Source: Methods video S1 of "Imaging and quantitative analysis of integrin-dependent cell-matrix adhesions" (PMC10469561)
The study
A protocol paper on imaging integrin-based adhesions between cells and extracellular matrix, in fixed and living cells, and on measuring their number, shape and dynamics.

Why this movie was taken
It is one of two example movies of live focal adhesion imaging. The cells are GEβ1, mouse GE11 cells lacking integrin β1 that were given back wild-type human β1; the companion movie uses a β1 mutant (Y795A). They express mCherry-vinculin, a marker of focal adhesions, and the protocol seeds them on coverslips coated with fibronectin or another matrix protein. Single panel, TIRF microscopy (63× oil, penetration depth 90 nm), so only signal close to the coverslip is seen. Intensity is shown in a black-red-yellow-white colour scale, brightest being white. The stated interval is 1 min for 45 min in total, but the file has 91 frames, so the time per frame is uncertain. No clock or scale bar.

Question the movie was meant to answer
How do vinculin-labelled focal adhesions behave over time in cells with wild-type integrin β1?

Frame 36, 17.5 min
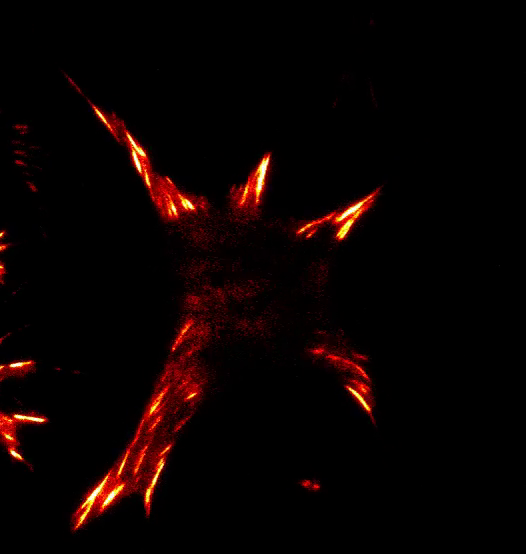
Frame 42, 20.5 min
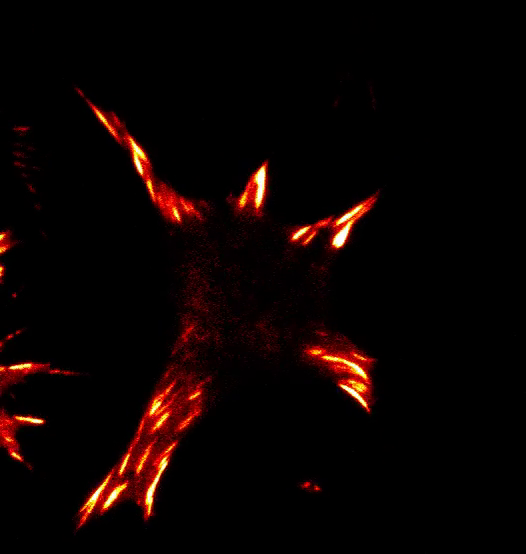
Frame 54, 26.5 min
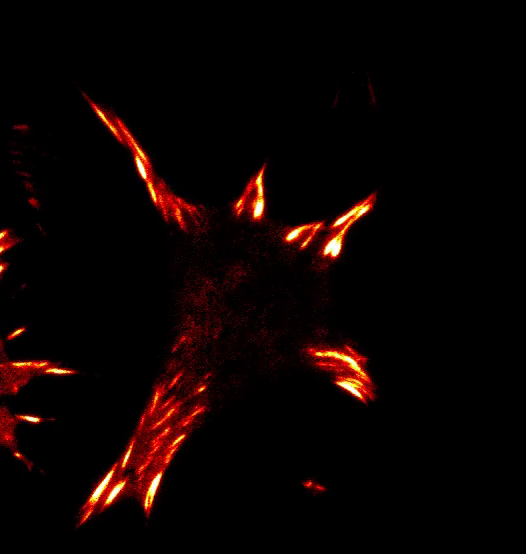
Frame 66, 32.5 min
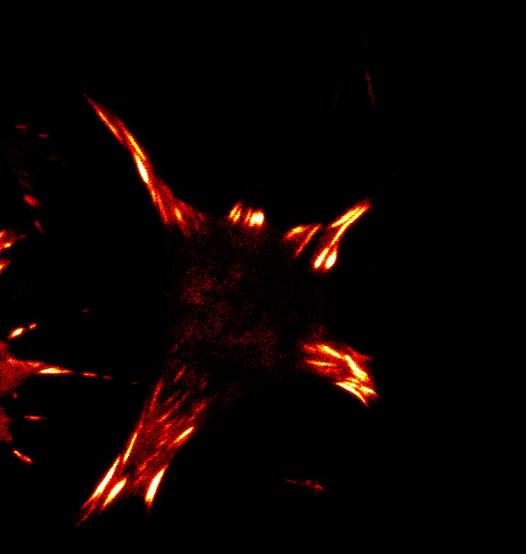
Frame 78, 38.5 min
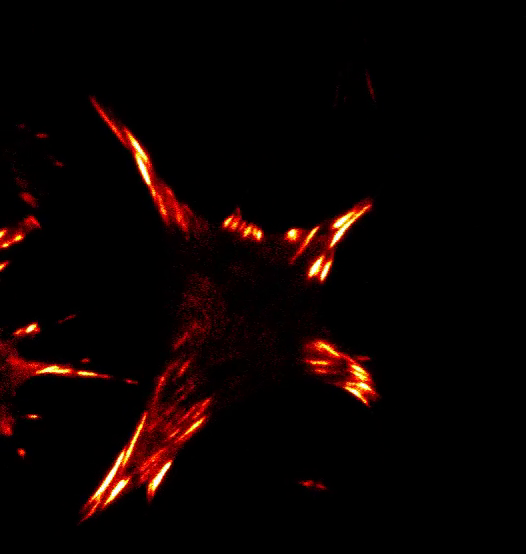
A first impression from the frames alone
A focal adhesion splits lengthwise from its inner end while still sharing an outer stalk. Seen: the broad inner end of one very bright plaque is notched by about 24-25.5 min, forms two lobes by 26.5-28 min, and is two parallel plaques by 30.5-33 min. For a time both remain joined to one outer strand, so the split opens from the side facing the cell body and runs outward. The pair then slides inward together, and by 38.5 min the shared stalk has thinned to a neck. Established: adhesions grow along the actin bundles that pull them, and splitting has been described, often with guidance from a separate actin template. Inference: the inner-end start suggests that diverging actin bundles peel the plaque apart, or that the widened inner end becomes unstable. A random loss of vinculin should not always open from the loaded end. The display is saturated here, so an earlier hidden slit cannot be excluded.

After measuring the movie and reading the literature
Sliding adhesion opens from its cell-facing end
In one retracting cell arm, one anchoring spot widens and opens into two, mainly from the side facing the cell body; a faint groove seen in two dimmed frames about seven minutes earlier hints, but does not prove, that it was already made of two strands.

What cannot be tested comes first: the movie has one label, vinculin, and the display is saturated, so the cause of the split, including any pull by diverging actin bundles, is untested. The count is 1 plaque in 1 cell.

The split itself is real. As the right-hand arm retracts, its inner plaque slides toward the cell body and opens lengthwise. The valley appears at the inner end first (dip 0.23 at frame 48, 0.44 at frame 50) while the outer part is still single, and by frames 62-64 the lobes are separate along their length. They share one outer stalk until about frames 63-66, and it then fades to a faint neck. Spacing grows from 6.5 to 12.5 px. The opening is mainly but not strictly inside-out: a shallow second valley near the outer neck appears at frames 54-56.

Was there an earlier hidden slit? Shadow bands accidentally dim the arm in frames 31-36. Two of the four frames with an unsaturated core, 33 and 35, show two stripes 3.5 px apart, with dips of 0.13 and 0.21. Smooth-plaque simulations reached at most 0.088 in 200 runs per frame, and 1 of 29 other plaque measurements reached 0.1. Frame 36 is borderline (0.09). Against this, frame 32 shows nothing, the paired-row test holds only in frame 35, and a blind profile misses the stripes, although that profile also misses the obvious split at frame 60. A small inner dip is present in 7 of the 10 frames 37-46, so the two stripes cannot be followed continuously into the two lobes.

Width rises from 7 px at frame 36 to 14.5 px at frame 60 without a step. This fits strands spreading apart, and equally a second lobe growing beside the first. The lobe axes do not steadily diverge: they are nearly parallel at frames 66-74, which weakens the diverging-bundle idea. I put strands coming apart at about 50%, a uniform plaque splitting at 25% and side growth at 20%.

The paper labels the movie as sliding adhesions and does not mention splitting in the passages searched, yet Fig 5C enlarges this arm and its colours show the fork. The nearest paper opened, PMC4714978, describes the reverse, bundle fusion with adhesion alignment. Longitudinal splitting is, from memory, already published; I could not open that work. No matching case was seen by eye in three regions of the mutant movie, and no second clear case in this one. It is a clear single example of what is probably a known behaviour.

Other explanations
1. Splitting of a uniform plaque by diverging pull or instability of the widened end (the first reader's version), about 25%. For: clean inner notch; f32 and the blind profile show no earlier slit. Against: stripes in f33 and f35; lobes nearly parallel at f66-74.
2. A second lobe grows beside the first at the inner end, about 20%. For: width doubles from f36 to f60; the left lobe first appears as a side shoulder at f44-50. Against: the slit also extends through plaque that was bright before. May act together with the leading reading.
3. Only vinculin clears from the middle, about 3%. Untestable with one label; the final spacing of about 2 um makes it unlikely.
4. Display or focus artefact, about 2%, for the visible split. Saturation hides the early slit but does not make two lobes move apart; the shadow bands are tens of pixels wide and over by about f37.

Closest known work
Nearest paper opened: PMC4714978 (passages read). Same: adhesion layout follows bundle geometry, since fusion of actin arcs goes with alignment of the terminal adhesions. Different: it is fusion, not splitting. PMC6639384 (passages): FA sliding is typical; no longitudinal splitting found. PMC7841166 (keyword search inside): nothing on splitting. PMC5187410 (passages): elongated paxillin structures along actin; no fission in those passages. PMC3275371 (stress fibre template): tried, not in the open collection. From memory only, neither found nor opened: Young and Higgs, Curr Biol 2018 (focal adhesions split longitudinally into fixed-width units) and Hu et al. 2015 (linear subunits of focal adhesions); they probably cover the phenomenon. What may be left as new: one example in a retracting arm, opening mainly from the inner end with a shared outer stalk.

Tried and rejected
Repeated frames: none. Fine fringes as the cause of the stripes: unlikely, the bands are broad. Blind blob profile: did not detect the early stripes (0.07, 0.00); it also gave 0.00 for the merged blob at f60, where the split is plain, so it is a poor test and its negative counts little. Paired-row test: supports stripes only in f35. Steady divergence of the lobes: rejected. A strictly inside-to-outside run: rejected (second valley at the outer neck). 'Splits always open from the loaded end': rejected as a rule, 1 case only. One row of panels in a check was wrongly cropped and redone in a check.

